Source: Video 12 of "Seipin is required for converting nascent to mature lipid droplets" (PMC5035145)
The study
The authors use Drosophila and human cells to ask what seipin, an integral membrane protein of the endoplasmic reticulum (ER), does when cells form lipid droplets, the organelles that store neutral fat.

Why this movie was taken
It is part of the basic description of where seipin is and how it behaves in living cells before droplet formation is induced. Drosophila S2 cells (methods: S2R+) carry GFP at the N-terminus of seipin at its own genomic locus, made by CRISPR/Cas9, so the tagged protein is at endogenous level (green). The cells were also transfected with BFP-KDEL, a marker of the ER, shown in red. No oleic acid was added and seipin was not depleted. Live imaging, spinning disk confocal; a single merged panel. The printed clock is given as sec:msec and appears to read seconds and hundredths, 0 to about 11.5 s over 47 frames (about 0.25 s apart; the related figure legend states 0.31 s). No scale is given for the movie.

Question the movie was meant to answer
How is endogenous seipin distributed relative to the ER, does its position change over seconds, and does it favour any particular part of the ER?

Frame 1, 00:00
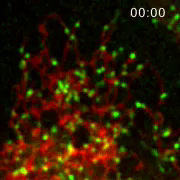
Seipin in this S2 cell is gathered into discrete foci in the ER membrane rather than spread evenly through it. The ER is one continuous membrane system: BFP-KDEL fills its lumen and shows a dense, probably sheet-rich or tightly packed region deeper in the cell, which opens into a sparse network of thin tubules toward the periphery. Seipin spans this membrane, and structural work shows that it assembles into rings of about a dozen subunits, so each focus is probably one or a few such oligomers. The brighter foci may hold more copies or simply lie closer to focus. Because GFP sits on the endogenous gene, overexpression is unlikely to have created the clusters.

Foci occur in both regions, strung along peripheral tubules, near tubule ends and apparent branch points, and crowded in places. A few seem to lack ER; the lumen of a thin tubule probably holds too little BFP-KDEL to register there. Counting foci by eye cannot show a preference, since the amount of membrane differs between regions.

Neutral fat made in the ER bilayer normally buds off as lipid droplets, and seipin is needed for normal droplet formation. Here no oleic acid drives that process and droplets are unlabelled, so the dark gaps cannot be identified. The coming seconds test whether foci stay put, travel along tubules, or move with them.

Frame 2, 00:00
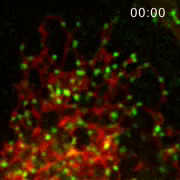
Seipin foci are mobile within the ER, and much of their movement does not require the tubules themselves to move. The loop of ER tubule at the cell edge and the long arc on the opposite side keep nearly the same course, yet the foci on them change position. Two foci that sat close together on the loop now lie well apart, and the arc carries two foci where one was clear before. The crowded group in the inner network has also resolved into separate spots, so it was at least partly a chance gathering of foci rather than one fixed assembly.

Not every focus moves: a bright one beside a dark gap in the inner network barely shifts, perhaps tethered or bound to something unlabelled. Some thin inner tubules do rearrange, so ER remodelling could carry some foci.

The printed clock has not advanced, so no speed can be given, and many matches are uncertain. Diffusion of oligomers in the membrane is the simplest explanation, but two frames cannot exclude directed transport.

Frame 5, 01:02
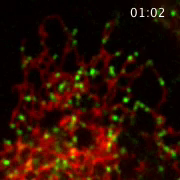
Seipin foci keep wandering along an ER scaffold that largely holds its shape, and now they show movement in opposing senses on one tubule. On the long peripheral arc, two separate foci draw together into a single elongated signal within about a second, while the tubule keeps nearly its course. Flow of the whole membrane one way would not bring them together; independent diffusion of oligomers would, though opposed motors remain possible. The joined signal may be only two foci too close to resolve, so fusion cannot be claimed.

Below this arc, several foci now form a curved row leading into an ER tubule, although BFP-KDEL is barely detectable beneath them. This supports the idea that foci apparently lacking ER sit on very thin tubules.

In the inner network, the crowded group has spread further, whereas the bright focus beside a dark gap has stayed within a small area. Its confinement is probably local tethering or geometry; without a droplet marker, its partner remains unknown.

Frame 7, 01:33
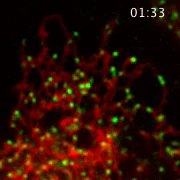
Seipin foci keep moving through a largely fixed ER, meeting and parting as they go. On the long peripheral arc, the focus at its crest travels down the tubule and comes to lie beside the elongated signal, which barely moves. In the inner network, a bright focus moves inward and settles beside another. Two steps in one direction suit transport, but a random walk produces such short runs too.

Next to a gap in the network, two foci probably came together into one irregular cluster and then appeared as two spots again. If so, encounters need not end in fusion. At the tip of the small loop, two foci now form one bright spot, either by binding or by lying too close to resolve.

The focus beside the inner dark gap has again hardly moved, and the pair at a nearby tubule is also nearly still. Seipin therefore seems to include mobile and confined foci; tethering or a hidden small droplet could explain the latter.

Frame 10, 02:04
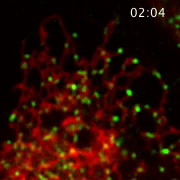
Seipin foci continue to meet and part along the ER tubules, and the arc now shows that close contact can be brief. Within about a second, its elongated signal draws out along the tubule and then resolves into a shorter streak nearer the crest and a separate focus farther down. The joined signal was therefore not a permanent fusion. Stretching along the tubule fits oligomers diffusing in a membrane so narrow that they move essentially along one axis, with fast movement during an exposure probably adding to the smear.

On a nearby inner tubule the reverse occurs: a loose pair becomes one compact bright spot, either bound or merely overlapping. The central cluster has also broken up again.

One focus moves steadily outward, and a faint ER strand now reaches toward it. A growing tubule may be carrying it, though it could be travelling along a tubule already there. The bright focus beside the inner dark gap still hardly moves, strengthening the case for confinement.

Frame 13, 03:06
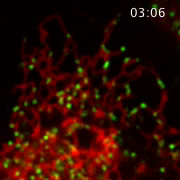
Seipin foci that looked like single bright spots now come apart, so those spots were probably two or more foci lying close together. On the inner tubule, the compact spot formed earlier resolves into two dimmer ones in about a second. The bright focus next to it draws out into a streak, then leaves one focus farther outward. The spot at the tip of the small loop also gives way to one focus nearer the loop's base and a faint one at the tip. Movement out of the focal plane could add to the dimming.

Meetings continue too: foci gather into one bright signal on a tubule below a branch point, and the two on the long arc draw together again. Repeated joining and parting on a nearly fixed ER suits diffusing oligomers that do not bind lastingly.

The seemingly confined focus beside the inner dark gap now elongates and dims, probably into two, which weakens the earlier case for firm tethering. The outward-moving focus has nearly stalled at the end of a clearer ER strand, so growth of that strand is unproven.

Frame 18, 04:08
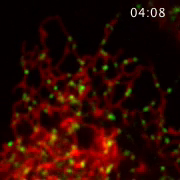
Seipin foci can reverse direction along the ER, which argues against steady outward transport. The focus that had stalled at the end of the peripheral strand shifts back toward the network and is then gone from the tip, while the strand remains. The focus is therefore not fixed to the tubule's end; a spot now nearer the strand's base may be the same focus.

On the long arc, the joined pair separates again, and a focus now lies just outside the arc, beyond a faint spur of ER. It probably entered a thin side branch, so seipin seems able to pass through tubule junctions.

The focus beside the inner dark gap brightens again but is still somewhat elongated, and it has crept more than its own width from where it lay before it dimmed. Its confinement is therefore to a small area rather than to a fixed point, and two foci lying close together remain possible. In the dense ER next to the large gap, several foci also rearrange but stay close together, perhaps because local membrane shape or shared binding limits their movement.

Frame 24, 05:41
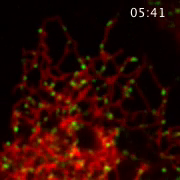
The ER itself remodels in this interval, and seipin is present on a growing tubule. A thin, straight tubule grows out from the network near the base of the long arc, advances step by step across the open space, and joins the inner tubule opposite. Seipin foci accompany it: one lies just behind the tip at first, and then a focus sits at the tip itself until the link is made, after which the tubule is left clear. The focus may be carried by the growing end or may diffuse along the new membrane as far as it reaches. Motors or growing microtubule ends, neither labelled here, extend ER tubules in other cells [PMC7090928]. The bright signal on the inner tubule also breaks into several spots. Another thin strand appears below, near foci that earlier seemed to lack ER, which further supports their placement on thin tubules.

The focus outside the arc returns to it, where a spur still points outward. This strengthens the side-branch reading and suggests seipin passes through junctions both ways. On the loop at the cell edge, foci advance outward along both limbs, which suits diffusion but cannot exclude transport. Beside the large gap, clustered foci spread along its rim and then regather, so local geometry may guide them without fixing them in place.

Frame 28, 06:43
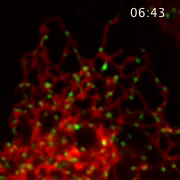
Seipin foci now turn back along tubules they had just travelled. On the loop at the cell edge, the foci that had advanced along both limbs move back toward the network while the loop keeps its course. This weakens the case for sustained outward transport of these foci and suits diffusion, although motors that reverse could do the same.

On the long arc, a focus at the crest moves out onto the faint spur there, and another climbs toward the crest. Seipin therefore seems to enter side branches at more than one junction. The bright cluster on the inner tubule compacts briefly, then spreads along it, whereas foci below a nearby branch point draw together into one very bright spot.

At the large gap, two foci on one side become a single bright signal, which may be overlap, and another stays at the opposite rim. The focus beside the inner dark gap barely moves, so confined and mobile foci still coexist. The recently built straight tubule persists, slightly bowed, and its far end slides a little way along the inner tubule.

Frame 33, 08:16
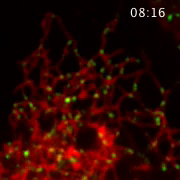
Seipin foci keep exchanging neighbours, and several bright signals from the last interval come apart. The very bright spot below the branch point persists for about a second, then leaves one dimmer focus there with others nearby. At the large gap, the bright signal on one rim separates into two, supporting overlap, while foci on the opposite rim disperse into the adjoining ER. Elsewhere in the dense network, foci gather into a bright spot that soon parts from a neighbour.

On the loop at the cell edge, a focus that had turned back heads out again and reaches the tip, while one on the other limb wavers and drifts inward. Repeated reversals favour diffusion over sustained transport. The loop itself narrows and its apex begins to push outward, so tubule remodelling may contribute. The straight tubule inside the long arc bows strongly while its inner end slides along the inner tubule to the rim of a neighbouring ER ring. It is faint at the end but still traceable, so the network has rearranged it rather than simply withdrawn it; junction sliding of this kind moves membrane without requiring seipin to move along it.

The focus beside the inner dark gap hardly moves, even as its surroundings rearrange. Its confinement is therefore probably local, although its cause remains unidentified.

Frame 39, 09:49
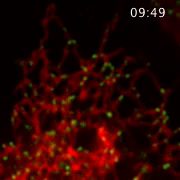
The ER extends at the cell edge while seipin foci stay behind. The apex of the loop there pushes outward as a narrow hairpin, mostly in the first half of the interval, then holds. The focus that had reached the old tip does not ride along; it lies on one limb, closer to the network. Unlike the straight tubule that grew earlier with a focus at its end, this extension, probably driven by microtubules or motors, proceeds without a visible focus at its tip. Focus position and tubule growth are therefore separable.

Clusters remain short-lived. The bright pair in the inner network merges into an irregular group, then spreads along adjoining ER. Near a branch point, foci briefly gather into a very bright spot that opens within about half a second into an arch, probably along a small curved tubule. Below the long arc, a bright group of foci begins to move in together with an ER strand.

The focus beside the inner dark gap stays almost fixed throughout, and one within the dense ER beside the large gap also barely moves for part of this interval. This points to local confinement, though its cause remains unknown.

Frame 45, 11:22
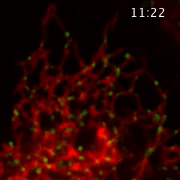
An ER strand below the long arc advances toward the network with a bright group of seipin foci at its leading end. The group moves forward at every step of the interval, over several focus widths, while BFP-KDEL fills in behind it and a short strand reaches down from the network. By the end the seipin group bridges the remaining gap, where BFP-KDEL is still weak. Such steady one-way movement does not look like the back-and-forth wandering elsewhere, so growth or sliding of the strand probably carries these foci; a very thin tubule already in place, filling with lumen as they pass, is the main alternative. The small ring of ER beside it closes or leaves focus.

Near the base of the long arc, scattered foci gather quickly into one large bright cluster, which elongates and divides along the tubule within about a second. Another bright signal then forms farther down and dims as it draws out. As before, these gatherings look like passing encounters or overlap rather than stable assemblies.

The extension of the loop at the cell edge still has no visible focus at its tip, so seipin accompanies some advancing ER ends but not all. The focus beside the inner dark gap dims but drifts only slightly, so it probably remains confined. Elsewhere foci still occupy tubules, junctions and dense ER, with no preference evident by eye.

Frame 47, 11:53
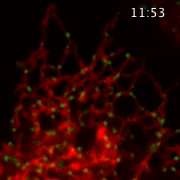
Seipin foci keep shuffling over a nearly fixed ER in this last half second, and mobile and confined foci still lie side by side. At the base of the long arc, the largest cluster opens into smaller spots and leaves two foci farther apart, another sign that such gatherings are transient. On the lower strand the seipin group moves on toward the network and draws out, with a separate focus ahead of it, while BFP-KDEL strengthens across the former gap as if the link is being completed. On the ER ring beside the arc, two foci sit near tubule junctions, but one frame cannot show preference.

By contrast, two foci on one limb of the loop at the cell edge barely move. A neighbouring tubule, briefly separate from that limb, appears joined to it again, by fusion or a shift in focus.

Over the whole movie, endogenous seipin forms discrete foci in tubules and dense ER alike. Most movement suits diffusion along the membrane, but some foci sit at ER ends that are advancing. Several foci, not only the one beside the inner dark gap, keep to a small area from start to finish. By eye, no ER region is clearly favoured. What holds the confined foci remains open without a droplet marker.

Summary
Seipin sits in the ER membrane as discrete, mobile foci, each probably one or a few oligomers. At 00:00 they occupy both the thin peripheral tubules and the dense deeper ER. Foci move along tubules that largely keep their course: two on the long arc meet between 00:00 and 01:02, partly separate by 02:04, and rejoin and part again by 04:08. Reversals on the loop at the cell edge (05:41 to 08:16) suit diffusion better than sustained transport. Several foci, including one beside an inner dark gap, keep to a small area throughout. The ER also remodels: a straight tubule grows across the space inside the arc by 05:41 with a focus at its tip, the loop's apex extends from about 07:45 to 09:18 without one, and a strand below the arc advances from about 09:49 to the end with bright foci leading it. GFP brightness falls steadily, to less than half, while BFP-KDEL stays nearly constant and sharp. This is most likely bleaching, so dimming is not evidence of disassembly.

The clock advances by 31 every second frame and rolls over at 60, although all frames differ. The movie lasts about 7 s if 0.31 s is one clock step, or about 14 s if it is one frame, so earlier durations of "about a second" are approximate.

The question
The movie answers this partly. It shows clearly that endogenous seipin forms discrete foci associated with the ER (00:00 to 11:53). Some foci over dim ER probably lie on very thin tubules. It also shows clearly that many foci change position within seconds while the tubules barely move (arc, 00:00 to 04:08; loop, 05:41 to 08:16), although a few stay confined. It does not settle preference. A rough count finds similar numbers of foci per area of visible ER in the tubular and dense regions, and no excess near junctions. Crowding and the unknown amount of membrane under each area make this weak evidence, and a review of other work describes seipin as preferring tubular ER [PMC11484260]. Diffusion is likely for most foci, not proven, without full tracking.

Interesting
1. A few foci move little from 00:00 to 11:53 while others travel past. The one beside the dark gap creeps more than its own width early on and then stays put; others, in the dense ER and near the lower strand, remain in place in every frame. In other work, many seipin foci sit stably at ER-droplet contacts [PMC9935593], so a small droplet or other contact site could hold them, or membrane shape could trap them. Confinement is fairly certain; the cause is unknown. Track foci alongside droplet and contact-site markers.

2. Foci meet, look like one, then part (arc, 01:02 to 04:08; inner tubule, 02:04 to 03:06). Seipin oligomers may meet without binding lastingly, which would keep them as separate units. Confidence is moderate, because overlap and mistaken identity remain possible. Faster super-resolution imaging with two differently tagged seipin pools could distinguish exchange from overlap.

3. Some advancing ER ends carry seipin and others do not. A focus sits at the tip of the straight tubule just before it links (about 05:10), and bright foci lead the lower strand one way (09:49 to 11:53), whereas the loop's extending apex shows none. Growth may sweep foci along, or foci may simply diffuse to the end; a visible focus does not seem to be required. The three cases are clear, but they are too few to generalise, and a dim spot could be missed. Image many growing tips in three dimensions, with and without microtubule depolymerisation or seipin depletion.

